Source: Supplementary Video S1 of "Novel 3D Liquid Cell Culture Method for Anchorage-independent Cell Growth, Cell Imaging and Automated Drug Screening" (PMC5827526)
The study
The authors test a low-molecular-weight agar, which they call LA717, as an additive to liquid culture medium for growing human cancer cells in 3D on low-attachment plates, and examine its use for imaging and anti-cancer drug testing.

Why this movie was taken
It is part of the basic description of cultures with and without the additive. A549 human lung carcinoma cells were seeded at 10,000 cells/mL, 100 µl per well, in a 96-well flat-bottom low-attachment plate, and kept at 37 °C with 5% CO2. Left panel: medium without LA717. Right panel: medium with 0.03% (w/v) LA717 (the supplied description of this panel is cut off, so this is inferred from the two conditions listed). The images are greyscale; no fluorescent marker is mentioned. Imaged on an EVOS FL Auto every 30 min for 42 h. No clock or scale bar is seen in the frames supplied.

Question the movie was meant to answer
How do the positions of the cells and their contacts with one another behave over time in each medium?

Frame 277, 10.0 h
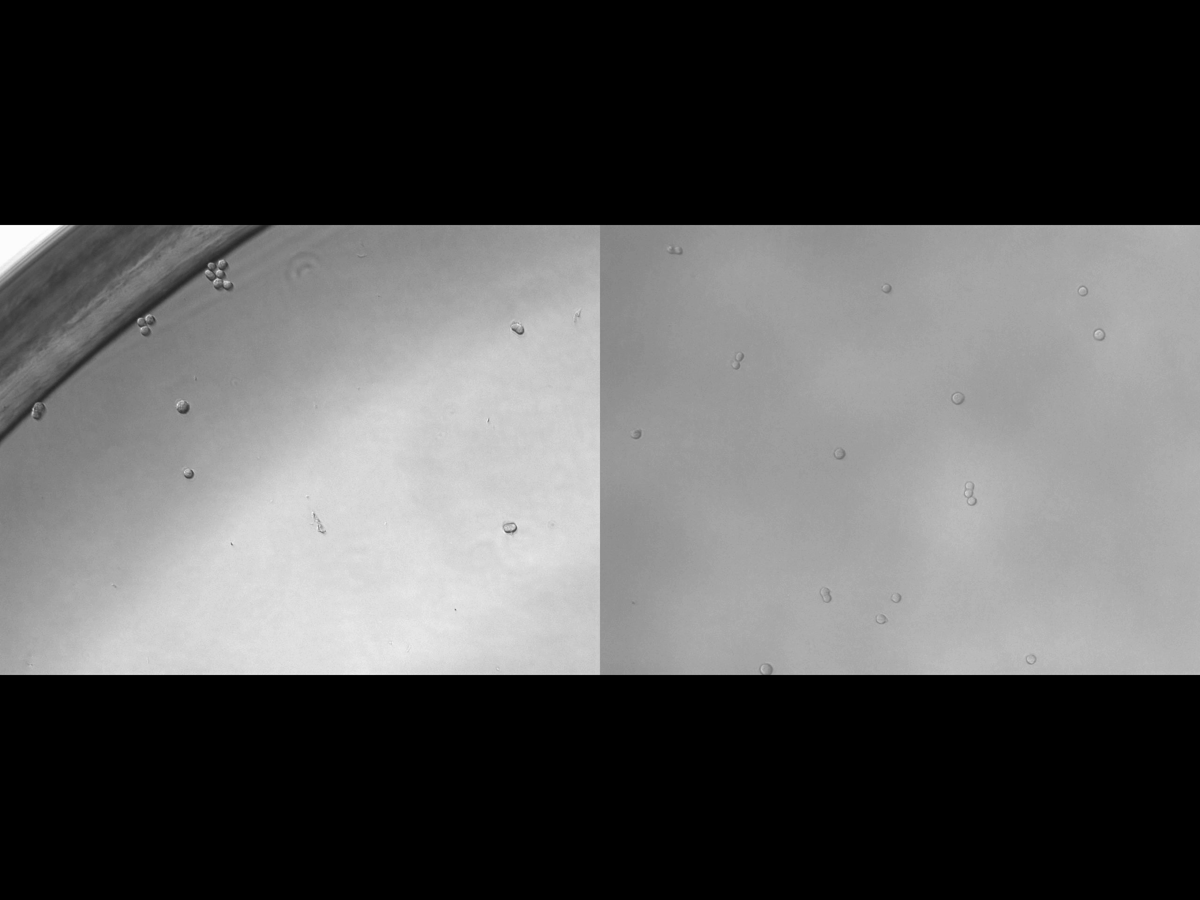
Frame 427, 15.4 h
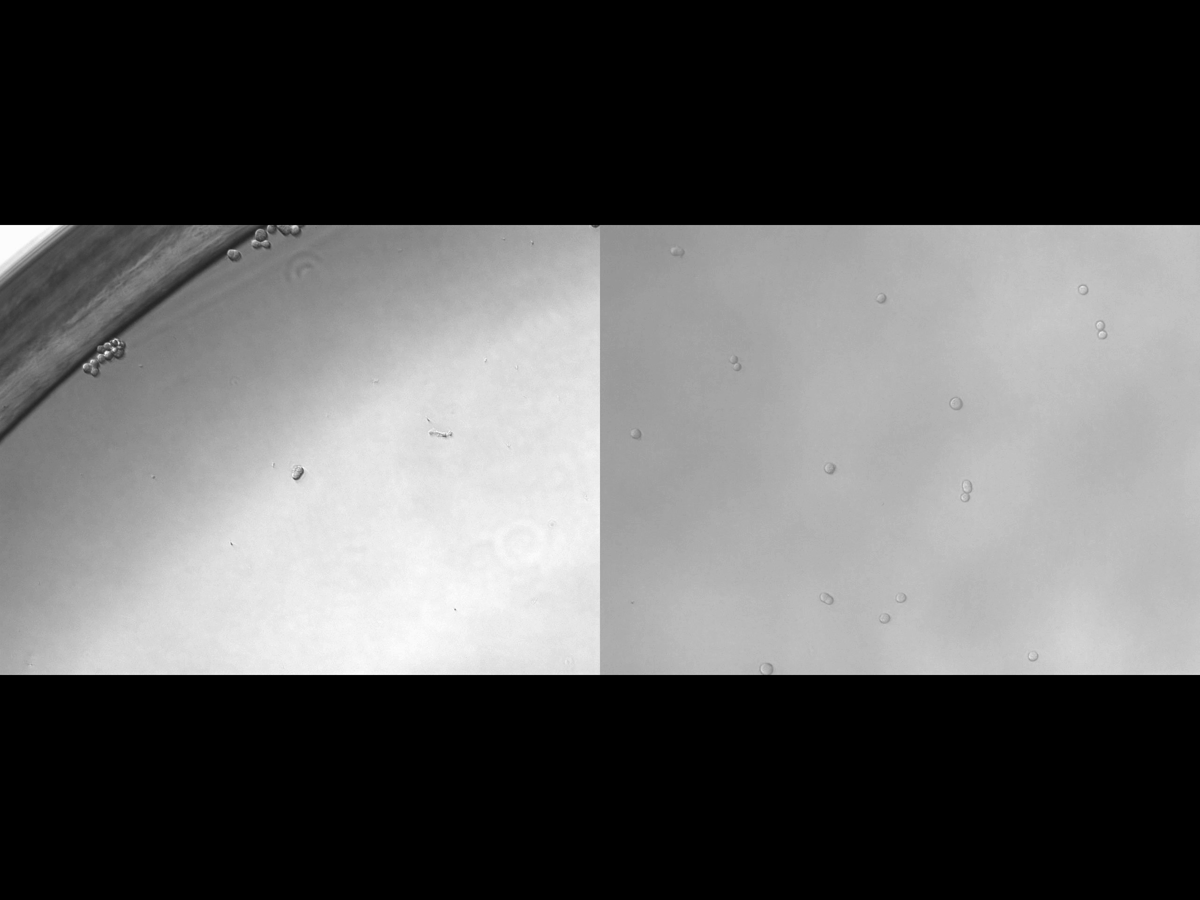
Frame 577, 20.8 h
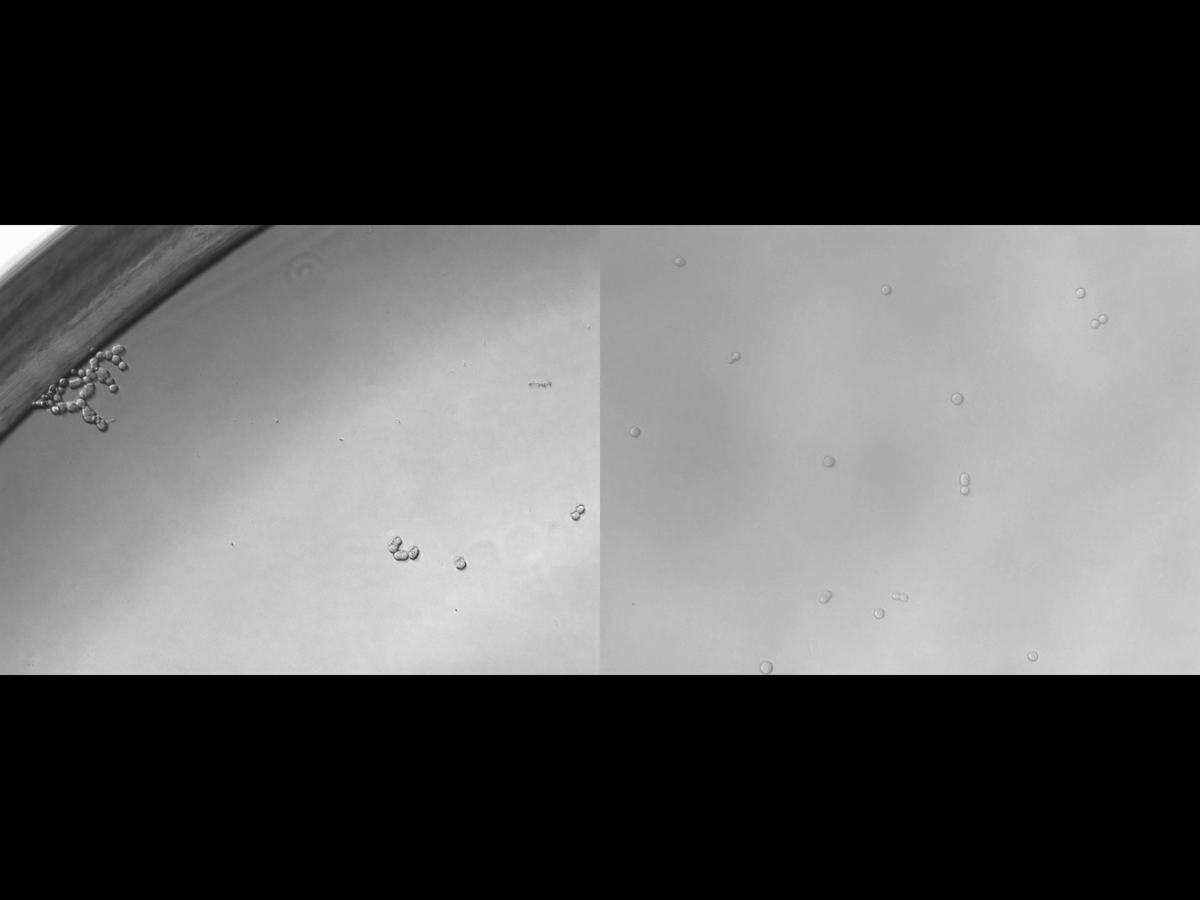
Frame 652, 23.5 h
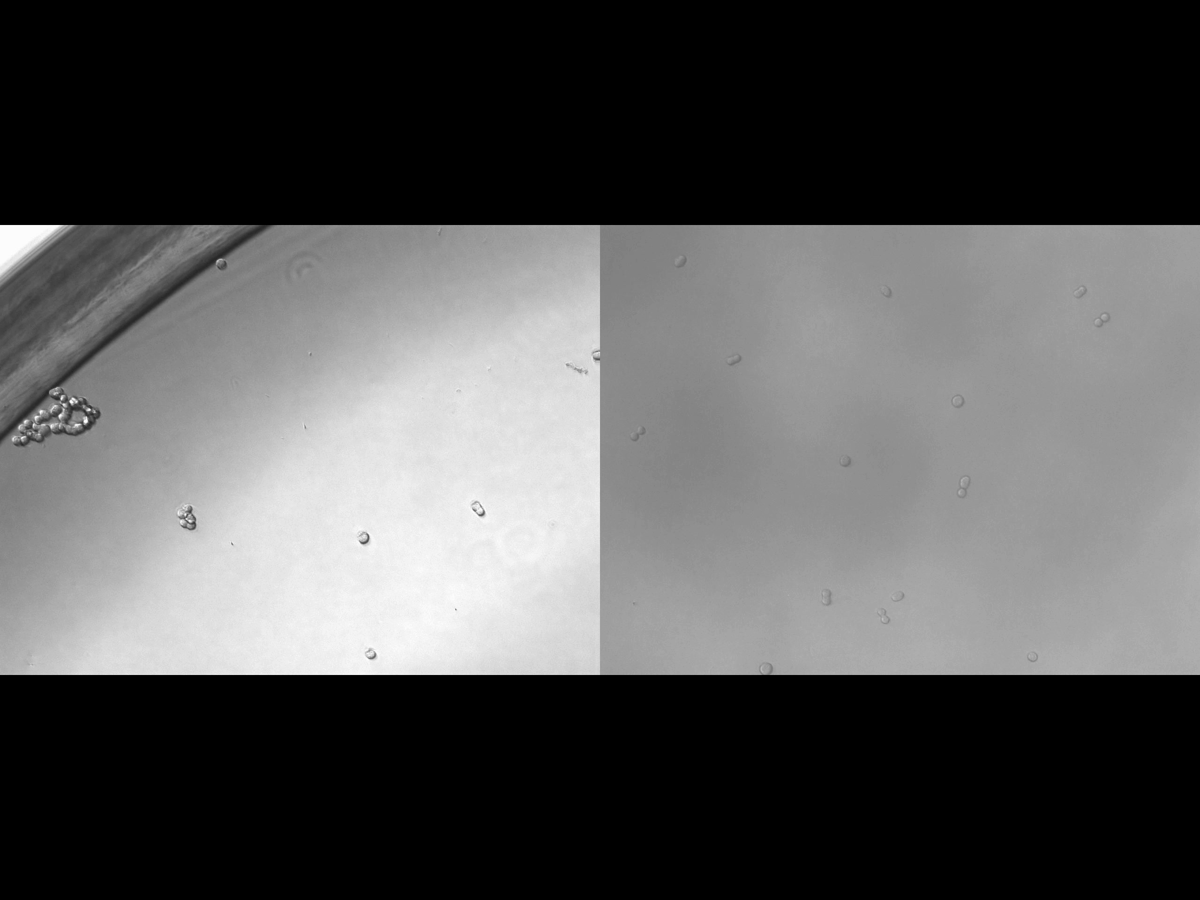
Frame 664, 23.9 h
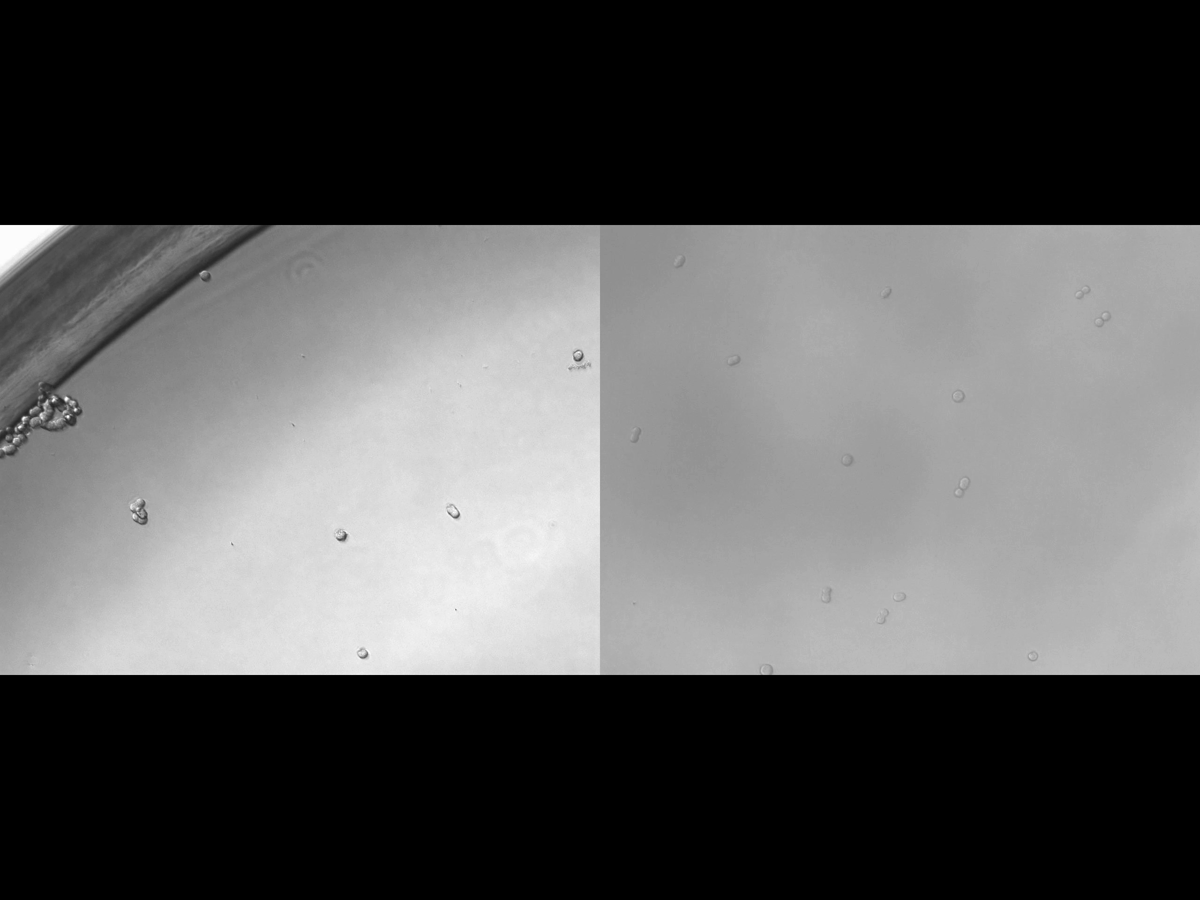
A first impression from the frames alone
Sisters merge outlines while the stranger in the same trio stays set apart. Seen: the sisters share one smooth oval with a faint seam by about 10.8 h. The neighbour that touched the trio at about 9.5 h stays behind a notch for more than a day. All three share the same medium and place, so this is an internal comparison. Inference: a contact inherited at cytokinesis may start broad and bear adhesion complexes, while a contact made by encounter must be built from a point. Tilt, cell-cycle stage and one example limit confidence.

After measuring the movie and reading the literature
Sister cells merge; a newcomer stays notched
In one three-cell group two newly divided cancer cells merged into a smooth oval within about an hour and a half while a cell that bumped into them stayed behind a notch for over a day, but 2 of 9 sister pairs in the same field were also slow, one of them for about a day, so kinship is not shown to be the cause.

A cancer cell on a non-stick surface can gain a neighbour by dividing or by bumping into one. The first reader saw a trio with both kinds of contact and suggested that an inherited contact starts broad while a new one must grow from a point.

What could not be tested comes first. There is one proven stranger contact, no other movie, no membrane or nuclear label and no 3D view, so no cause or mechanism is tested here.

The observation itself holds. After repeated frames are collapsed the movie has 94 images. In the trio a round cell splits at image 20; outline area rises 1.24-fold, against 1.26 expected for one sphere becoming two. A separately tracked cell comes from the right and touches at image 21. The sisters lose their waist by image 23, about an hour and a half after splitting. The newcomer stays behind a notch, 0.70-0.74 of the smaller cell's width at ages 6-23 images and about 0.94 near the end, some 32-36 h by eye. A blunter mask has the notch almost gone in the last 8-10 images.

The explanation is not supported. The trio's sister contact did not start broad: its first waist was 0.70. Eight other divisions can be followed in the same medium. Six of eight merge within about 15 images, but one takes 20-23 and one about 55, roughly 25-27 h. With the same tool, that slowest sister pair has a neck of 0.74 for 18 images and 0.77-0.81 for the next 24, close to the newcomer; the blunter mask agrees. So 7 of 9 sister pairs are fast and 2 of 9 slow, and merging is not always final, since one early-merged pair re-notches late.

The count also speaks partly for kinship: the newcomer is the slowest of ten contacts, which chance alone would give one time in ten. I therefore keep a modest sister advantage as a live possibility. The simpler reading, inferred and not shown, is that rounded cells differ in how soon they spread on a partner, in line with the cortical-tension view of contact growth.

The source paper says in one place that LA717 prevents new adhesion but keeps adhesion after division, and in another that accidental contacts do adhere. The trio fits the second. Its SEM and outline images show lobed clusters, but contact widening was not found measured. A left-panel pair I first took for strangers proved more likely to be a division and is withdrawn as a stranger control.

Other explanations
1. Kinship: sister contacts mature faster. For: 7 of 9 sister pairs fast, 1 of 1 stranger slow (slowest of 10, chance 0.1). Against: 2 of 9 sisters slow; narrow first waists. The narrower form 'starts broad' is contradicted in the trio and in URlow. About 0.2.
2. LA717 hinders new contacts more than inherited ones (paper's Discussion). For: 1 of 1 new contact notched. Against: it adheres for over 30 h and fills partly; Fig. S2 legend says accidental contacts adhere. No stranger control without LA717: the left-panel pair first thought to be strangers is preceded by one large round cell at image 1 and is probably a division; it stays notched for roughly 14 images without LA717, so slowness does not need LA717. About 0.1.
3. Furrow regression giving one binucleate cell. For: fast merging. Against: separate balls at image 20, seam seen later. No nuclear label, so untested. About 0.06.
4. Tilt or focus. Tilt can hide a waist (URup looks round at images 85-87) and may shorten apparent merging times; it cannot create a lasting notch. About 0.04.

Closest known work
PMC5827526 (source; passages, Figs 1, 2, 4-6 and supplement opened): states in words whether sister and new contacts adhere; not their shape or rate.
PMC3722483 (opened), nearest known principle: contact expansion is set by cortex tension and cadherin signalling. Same: contact growth from a small contact. Differs: no sister-stranger comparison in the passages read.
PMC13215057 (opened): E-cadherin at the cleavage furrow and nascent daughter contacts in hepatocytes; supports the premise of kinship, but no stranger comparison in the passages read.
PMC6481720, PMC7787963 (search openings only): suspended doublets under load; fibroblast aggregation.
Left as new: only the spread of sister-doublet merging times (about 1-27 h, 9 pairs, one field) and one slow stranger contact.

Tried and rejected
First neck tools failed on low-contrast pairs (TL, L2, BotA, BotB, BotC, Lft, Top): oblique shading left one flank out and gave false low necks. A shading-insensitive mask mostly fixed this but is blunter, reads notches shallower, and still fails in single images (Top 50-51, Lft 58, BotC near age 20). The doublet BotA was left out of the counts because its origin is unproven; it stayed notched to about image 20. My first draft called the left-panel pair probably strangers; checking images 0-2 shows one large cell before the pair, so that claim is withdrawn. Left-panel cells drift too far to give a clean stranger control. Furrow regression could not be tested.

